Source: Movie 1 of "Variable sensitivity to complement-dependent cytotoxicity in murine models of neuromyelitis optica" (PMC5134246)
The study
Mouse models of neuromyelitis optica, an autoimmune disease of the central nervous system, need added normal human serum as a source of human complement. The authors add this serum, with or without an antibody against the astrocyte water channel aquaporin-4, to mouse neurons, astrocytes, oligodendrocytes and their progenitors in pure cultures, mixed cultures and brain slices, and follow how each cell type responds.

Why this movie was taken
It shows a pure culture of differentiated mouse oligodendrocytes given 5% human serum, without the antibody. The progenitors were purified from newborn mouse cortex and differentiated with T3. Single panel: high-definition phase contrast (grey) overlaid with red fluorescence from DRAQ7, a dye in the medium that labels the nuclei of dead cells. IncuCyte live imaging, 10x objective, in the incubator. Images were captured every 15 min; the legend says cultures were scanned for 24 h, but the printed clock in this file runs from day 0, 0:00 to day 0, 8:00. Scale bar 300 µm; field 1.54 x 0.97 mm.

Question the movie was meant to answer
Do the shape of the oligodendrocytes and their DRAQ7 labelling change over time in human serum, and if so, how and when?

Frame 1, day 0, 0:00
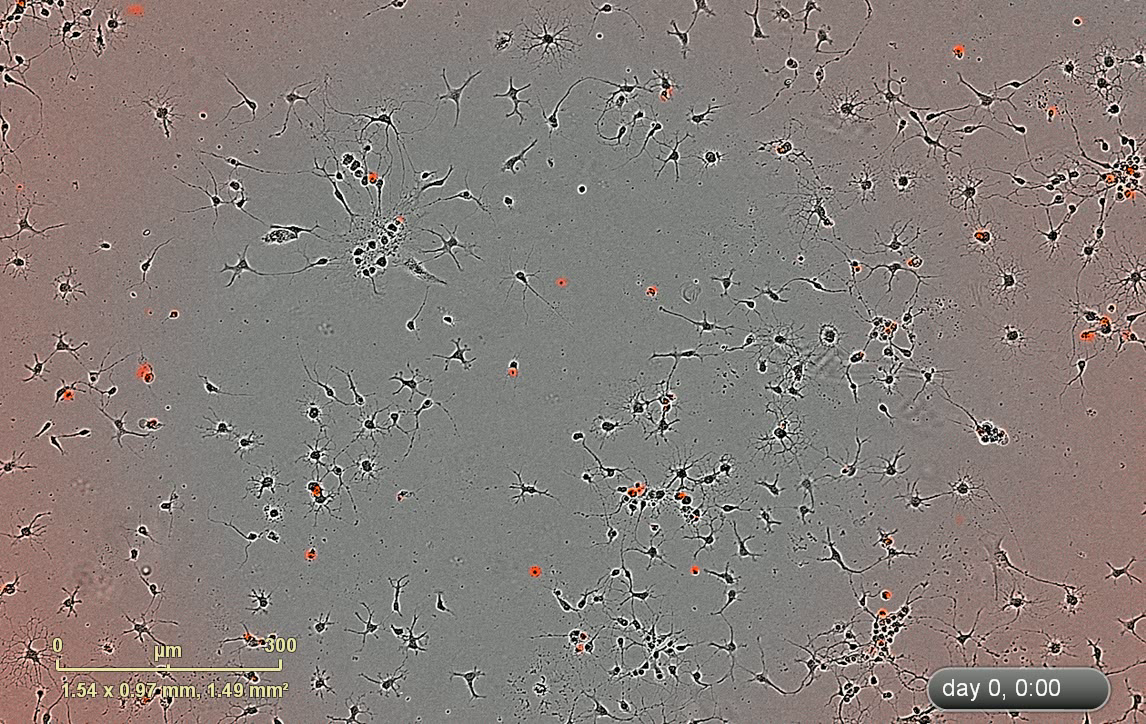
These are mouse oligodendrocytes, grown without the axons they would normally wrap in myelin. T3 drives progenitors to stop dividing and mature, and without axons they spread their processes over the dish. The culture is at mixed stages: some cells have dense radial arbors around a compact soma, while others have only two to five simple processes and are probably less mature. Many long processes reach neighbouring cells, and some cells sit in tight clumps.

The experiment adds human serum, which carries complement, without the aquaporin-4 antibody. Oligodendrocytes generally lack aquaporin-4, so any injury here would need another trigger, such as natural human antibodies binding mouse cells or direct complement activation. Complement can end in the membrane attack complex, a pore that lets in water and ions. Mouse CD59 does restrain human complement in other work, since CD59-deficient mice are far more sensitive to human complement plus aquaporin-4 antibody [PMC5316191]; whether these oligodendrocytes carry enough of it is unknown. DRAQ7 enters only cells whose membrane has failed, so it reports death rather than early injury.

At this point most cells look intact: their processes are extended and their nuclei exclude DRAQ7. The labelled nuclei, about 40 in the field, lie mainly in clumps or in small rounded cells, probably deaths from purification and culture. The diffuse signal toward the field edges is uneven background, not dying cells.

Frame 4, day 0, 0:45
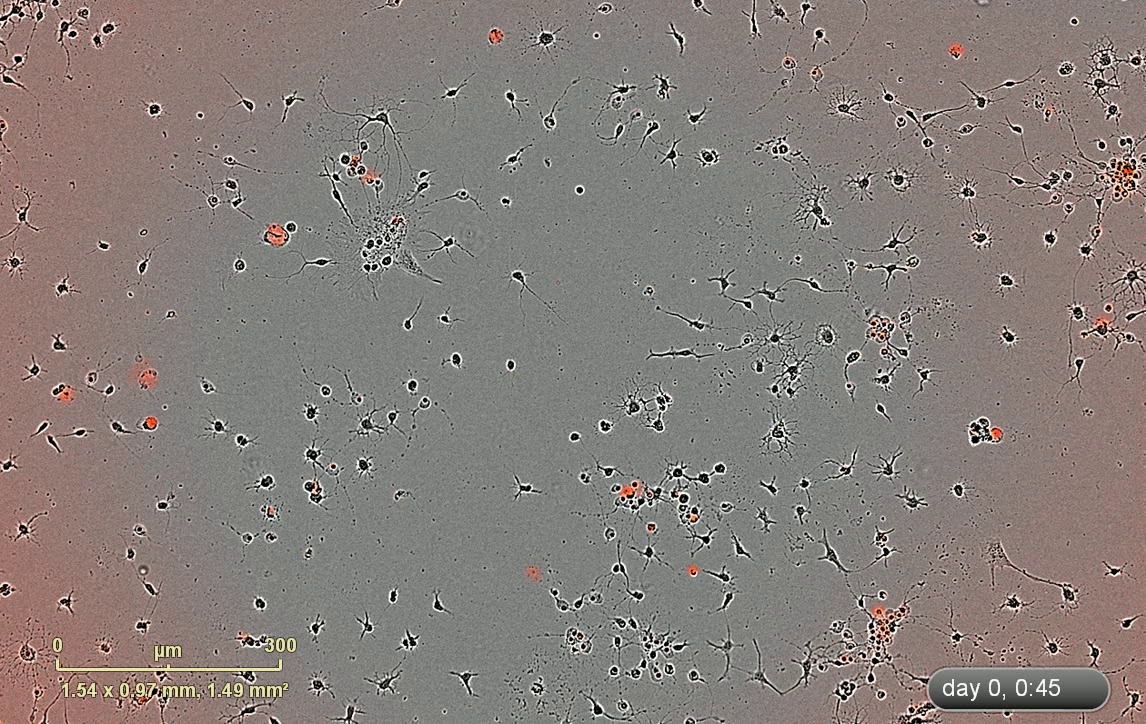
The oligodendrocytes are withdrawing their processes well before most of them lose membrane integrity. Arbors are still largely extended at 0:15, but by 0:45 many somata are compact with short stubs, and some former processes survive only as rows of beads. One star-shaped cell left of the large cluster collapses between 0:15 and 0:30 and is rounded by 0:45, yet still excludes DRAQ7. Other cells keep their arbors, so sensitivity varies.

Sublytic complement pores could explain this: calcium entry would activate calpains and dismantle the cytoskeleton, while swelling would bead the processes. Serum lipids such as lysophosphatidic acid, or thrombin, could also drive RhoA-dependent contraction; heat-inactivated serum would help separate these.

Death is still limited. A granular cell beside that cluster takes up DRAQ7 by 0:15, then balloons, consistent with lysis. Several initially labelled bodies fade or disappear, probably through detachment or DNA dispersal, so the labelled count underestimates cumulative death.

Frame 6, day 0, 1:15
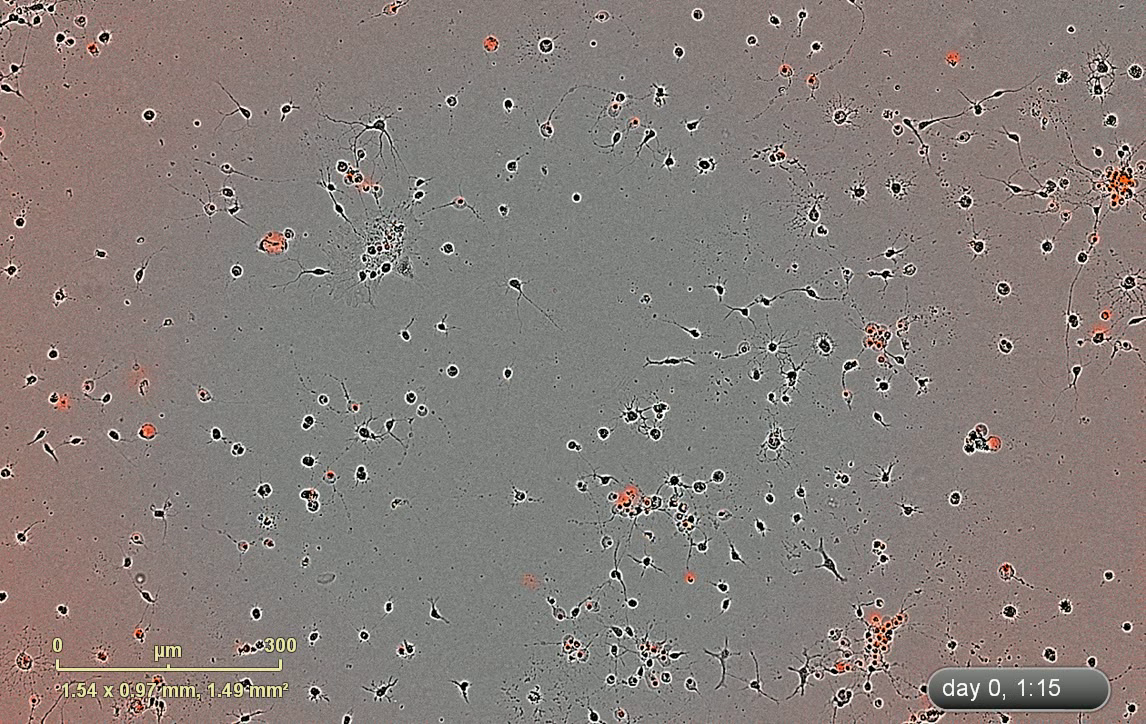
Rounding is now spreading through the culture, and membrane failure is beginning to follow it in a few isolated cells. The clearest sequence is in the lower right. A broad, flat, granular cell joined to its neighbour by a thick process at 0:45 has contracted into a round body by 1:00, with faint DRAQ7 in its nucleus, and its process has become a row of beads. Its collapse and permeabilisation therefore fall within one 15-minute interval, unlike the star-shaped cell that rounded without taking up dye. The neighbour loses its link and rounds but still excludes DRAQ7.

Many former arbors are now bare somata ringed by dots, so processes are probably fragmenting in place as well as retracting. Some somata look plumper, which would fit pore-driven swelling, although rounding alone could do this. Several radial and multipolar cells keep their processes, perhaps through stronger complement regulation or membrane repair. Most rounded cells remain unlabelled, so structural injury still runs ahead of death.

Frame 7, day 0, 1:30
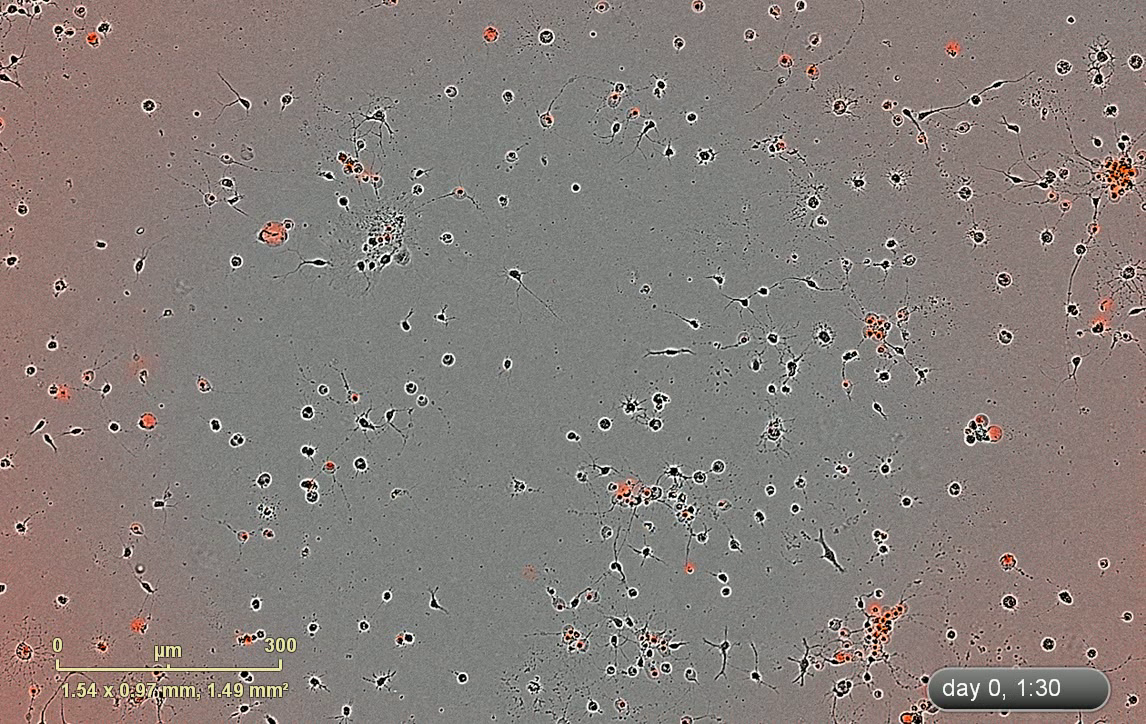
The oligodendrocytes keep losing their arbors faster than their membranes fail, and cells that held out until now are joining in. Two multipolar cells right of centre, below the persistent radial cell, shrink within this interval to round somata with fine stubs. The large branched cell above the left-hand cluster loses most of its thick processes, leaving thin, broken remnants. All three still exclude DRAQ7, so having branches at 1:15 delayed injury but did not prevent it.

Where permeabilisation has begun, it progresses. The granular cell that collapsed at 1:00 now has a brighter nucleus, probably as more dye enters and binds DNA. In the small clump at right, a faintly labelled cell now has a clear, distended outline around a brighter nucleus, beside an already swollen dead one. Swelling with dye entry fits necrotic lysis, as membrane attack pores can cause, better than classical apoptosis. It does not prove complement is responsible, and in other nucleated cells blocking the swelling does not prevent complement killing, so swelling may accompany death rather than cause it [PMC5829068]. A nearby stout, spindle-shaped cell shortens its side arm but keeps its two main ends; it may be less mature or another cell type.

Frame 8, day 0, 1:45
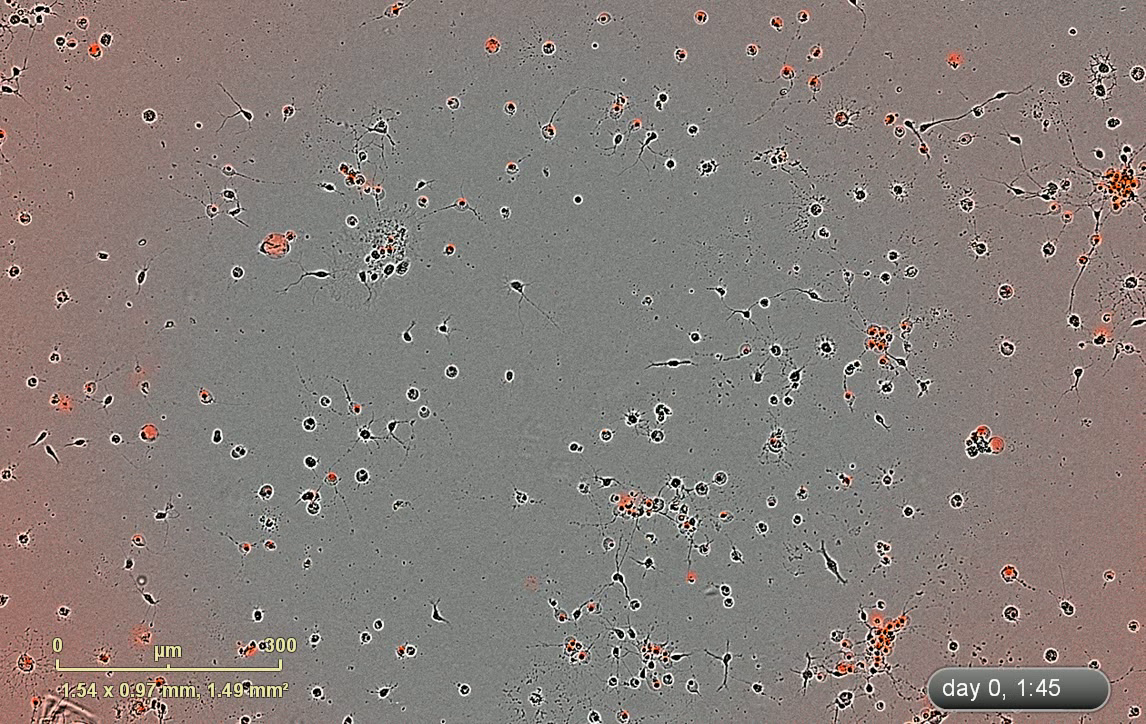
Membrane failure is now catching up with the loss of processes. Several isolated oligodendrocytes that were already round and excluded DRAQ7 at 1:30 now have labelled nuclei: two in the upper centre, one to the right of the large left-hand cluster, and others along the upper edge. Labelled bodies rise from about 54 to 80 in this one interval. Already labelled cells do not all brighten, and some fade, so this is new dye entry rather than a general rise in signal. The delay between rounding and permeabilisation fits pores or other damage building up until repair fails, though slower secondary death after detachment could look similar.

Shape change continues too. A slender cell with one long process, right of centre, becomes a bare round soma within this interval, and a star-shaped cell below the lower central cluster shortens its arms; both exclude DRAQ7. In contrast, a radial cell nearby gains a stronger DRAQ7 spot while keeping a ragged fringe, so full retraction is probably not required before lysis. The stout spindle-shaped cell has now lost its side arm but keeps both main ends and stays unlabelled, so even this resistant cell sheds processes.

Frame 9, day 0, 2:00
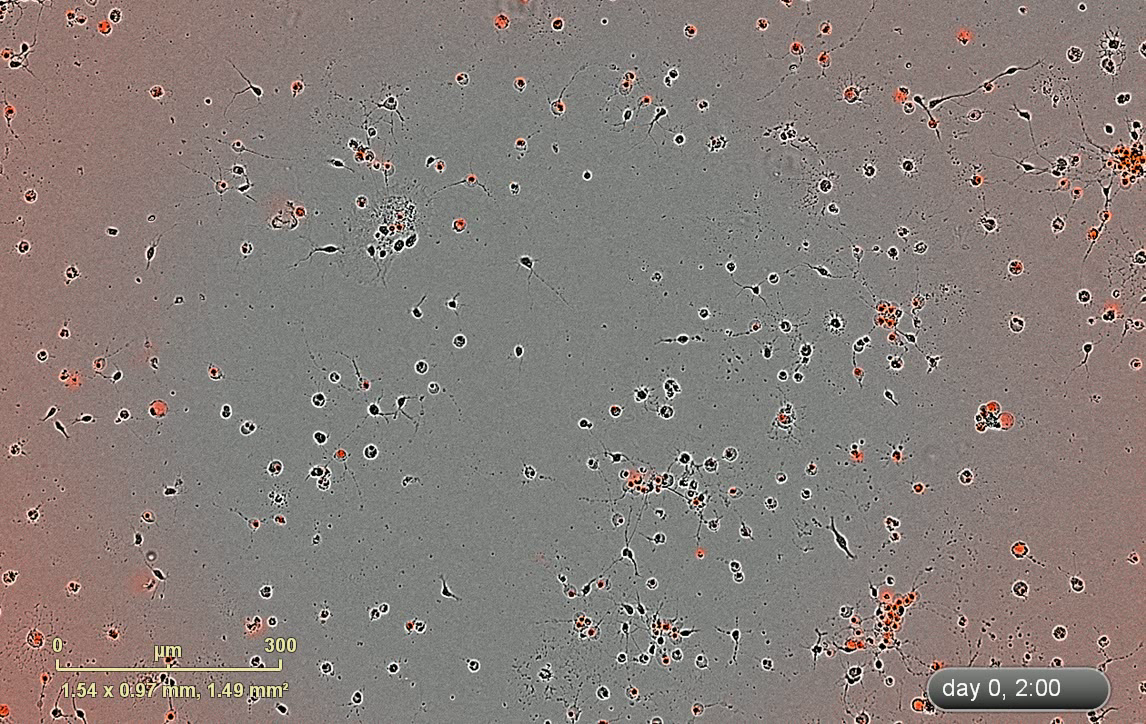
Two stages of injury advance together: more oligodendrocytes lose membrane integrity, and cells that had kept their shape begin to collapse. In the lower right, a star-shaped cell with short arms and a nearby round cell with fine stubs both excluded DRAQ7 at 1:45 and now have labelled nuclei. The star-shaped cell again shows that lysis need not await full retraction. Another member of the small right-hand clump also takes up dye.

A slender bipolar cell right of centre contracts to a rounded soma flanked by beaded remnants, yet excludes DRAQ7, while a branched cell nearby becomes a bare round soma. The stout spindle-shaped cell remains unchanged.

The ballooned dead cell beside the large left-hand cluster collapses into a crumpled remnant and loses most of its DRAQ7 signal. Its swollen membrane has probably ruptured, dispersing stained DNA. This supports lytic death and shows that fading here is not recovery, though complement is still unproven as the cause.

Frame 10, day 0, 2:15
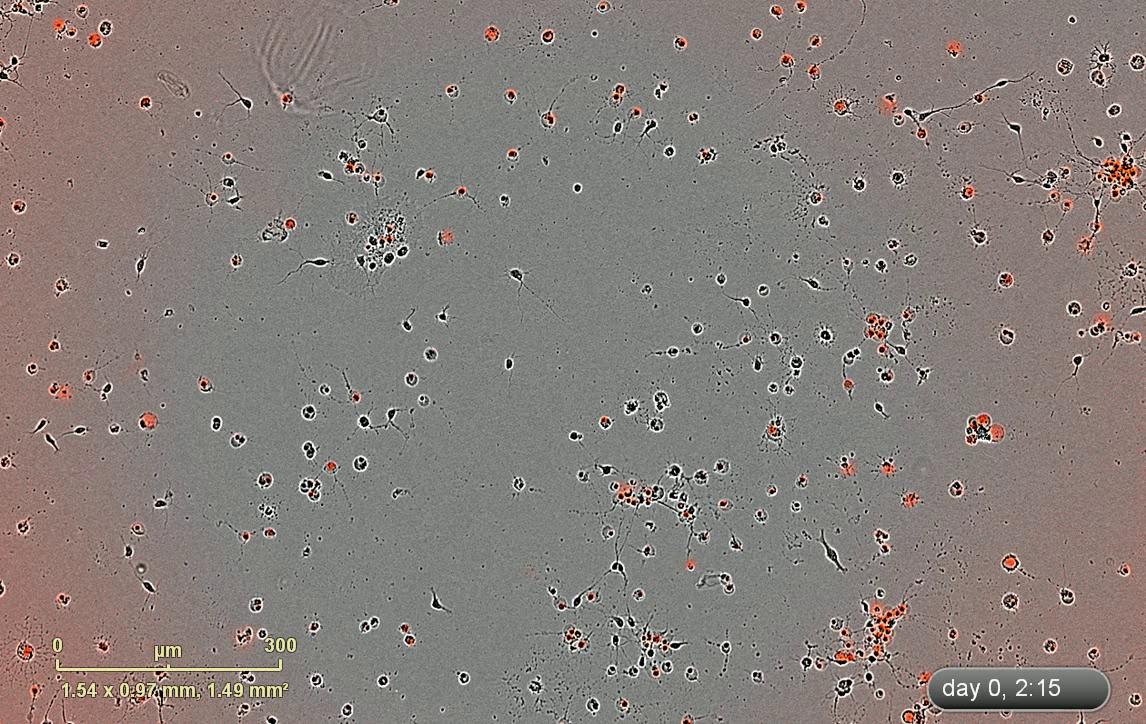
The oligodendrocytes are now moving through the later steps of lytic death, as fresh dye entry and breakdown of already dead cells proceed side by side. In the lower right, a compact, sharply outlined cell with a labelled nucleus becomes a ragged patch of diffuse DRAQ7 within this interval. A labelled cell to the right of the large left-hand cluster also loses its crisp outline and fades. Both probably lose their remaining cell boundary and release or spread their DNA, the end stage already seen in the ballooned cell, but here without obvious ballooning at 2:00.

New permeabilisation remains scattered: a granular rounded cell in the upper centre and a round one near the small right-hand clump gain DRAQ7. Meanwhile, a branched cell between the two lower clusters contracts to a round, unlabelled soma with thin remnants of its arms. This asynchrony suggests that cells differ in their resistance or repair. The stout spindle-shaped cell still holds its shape and excludes dye.

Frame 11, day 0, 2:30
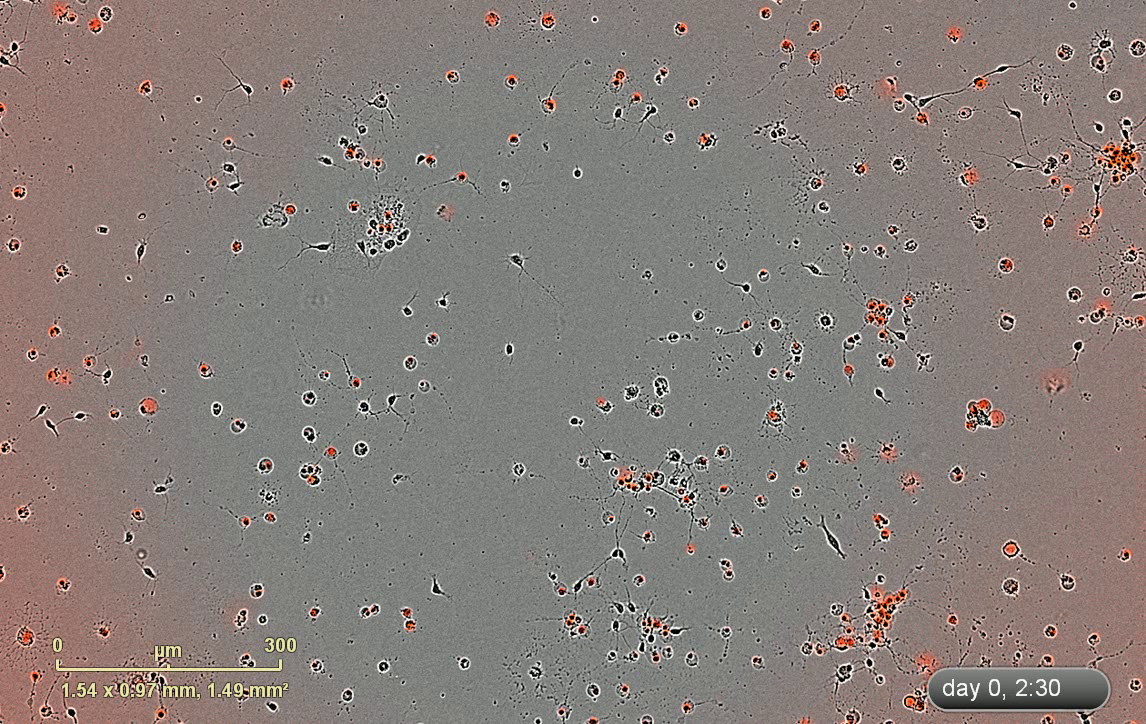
Dye entry is again the main event, now reaching more of the oligodendrocytes that had already rounded up: labelled bodies climb from about 100 to 130, with more newly labelled positions than in any earlier 15-minute interval. In the pair above the lower-right cluster, only faintly labelled at 2:15, both cells now show strong DRAQ7. Below the mid-right clump, a compact cell's label, just visible in a rounded bulge at its side at 2:15, about doubles. In the upper right, a rounded soma with a short fringe goes from unlabelled to labelled. The bulge suggests water entry or membrane blebbing as the membrane fails, compatible with lytic pores but not specific to complement.

Breakdown continues downstream: the dead star-shaped cell and the ragged patch beside it lose compact signal and become hazier, probably as chromatin decondenses and disperses. A blurred DRAQ7 patch that appears farther right, where no cell lay before, is probably floating dead material rather than a new death there. The stout spindle-shaped cell keeps its shape of 1:45 and excludes dye, as do several slender cells, so susceptibility still differs between cells.

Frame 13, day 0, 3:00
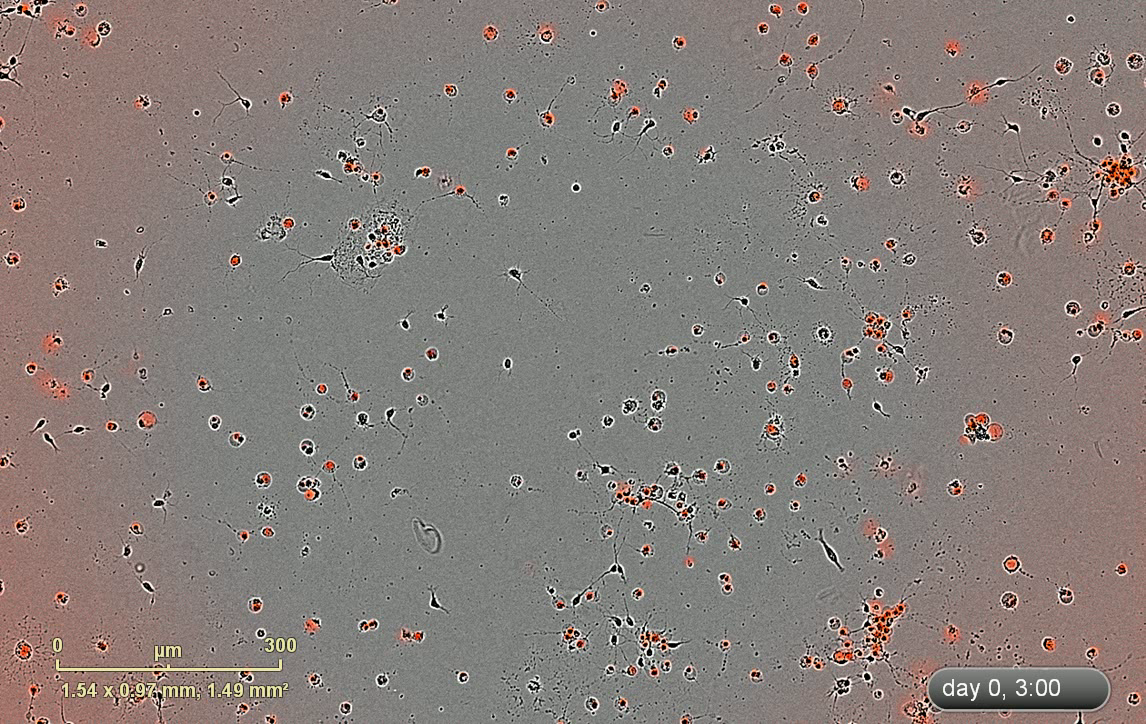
The oligodendrocytes now show the late part of lytic death clearly enough to time it in one place. The pair above the lower-right cluster, faintly labelled at 2:15 and bright and compact at 2:30, spills into diffuse DRAQ7 patches by 2:45 and is reduced to shrunken remnants beside fading haze by 3:00. Dye entry to nuclear dispersal thus takes these cells about 30 minutes. A labelled cell to the right of that cluster also becomes diffuse. Nuclear material is probably decondensing and escaping through ruptured membranes, unlike the compact fragments typical of apoptosis. The dead cell to the right of the large left-hand cluster, already ragged at 2:30, now lifts off and drifts away by about 60 µm, so lysis can end in detachment.

Permeabilisation still recruits cells that had already rounded. The bipolar cell that collapsed by 2:00 now has faint DRAQ7, roughly an hour after losing its shape. A touching pair left of the spindle-shaped cell deepens the faint label it had at 2:30, and several round cells in the left half and inside the large cluster become labelled. That lag suggests cells can resist lysis for a while after their arbors fail. The spindle-shaped cell remains extended and unlabelled.

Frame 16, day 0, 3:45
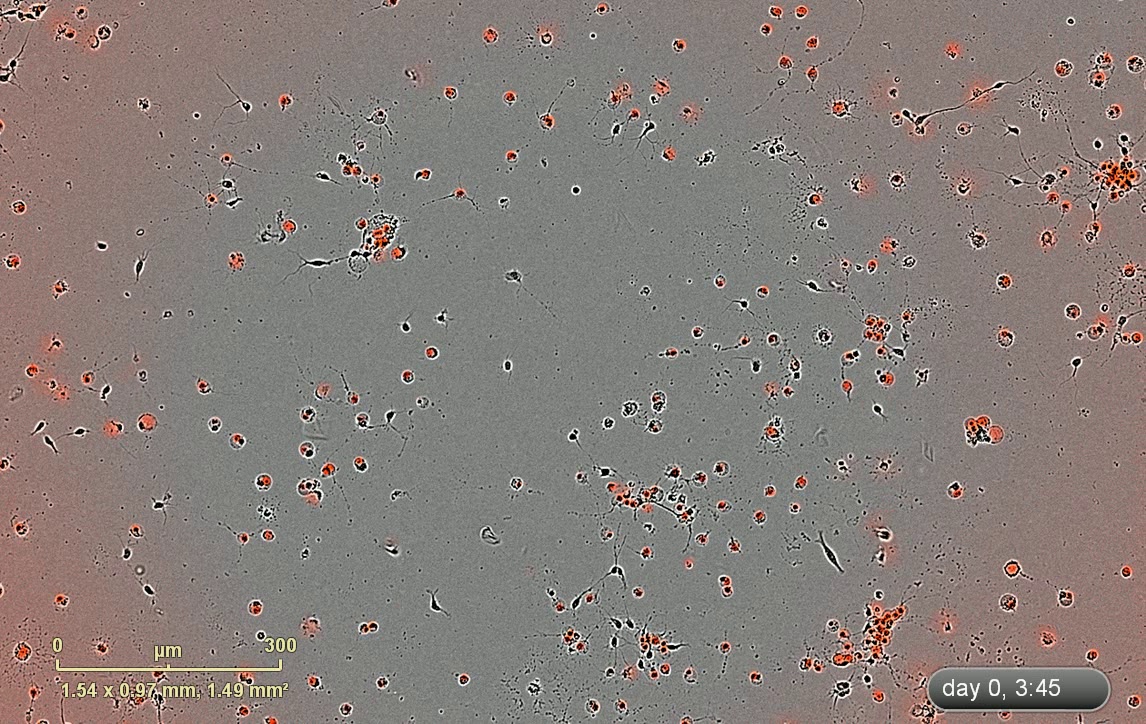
The oligodendrocytes in the large left-hand cluster now lose their last broad membrane network, and more of them take up DRAQ7, so labelled area within the cluster rises by about three quarters between 3:00 and 3:45. The lacy sheet still surrounding this cluster at 3:00 is largely gone by 3:15, leaving compact cells and a rounded, swollen profile beside the branched neighbour. That profile still lacks DRAQ7 at 3:45, so it may be a swelling cell before permeabilisation or an anucleate membrane bleb. Such abrupt loss after hours of persistence suggests detachment or cytoskeletal contraction once adhesion fails.

Dead cells keep breaking down at different times: a compact labelled cell in the lower right becomes diffuse by 3:15, and one below and left of the large cluster becomes granular and spread out, consistent with chromatin dispersal. Dye entry also recruits new round cells, including one near the bright upper-right clump. The detached remains of the dead cell that lay right of the large cluster drift a further 150 µm or so away, still faintly hazy with DRAQ7, so dead cells can leave their death site before the label is lost. The stout spindle-shaped cell and several slender cells remain unlabelled.

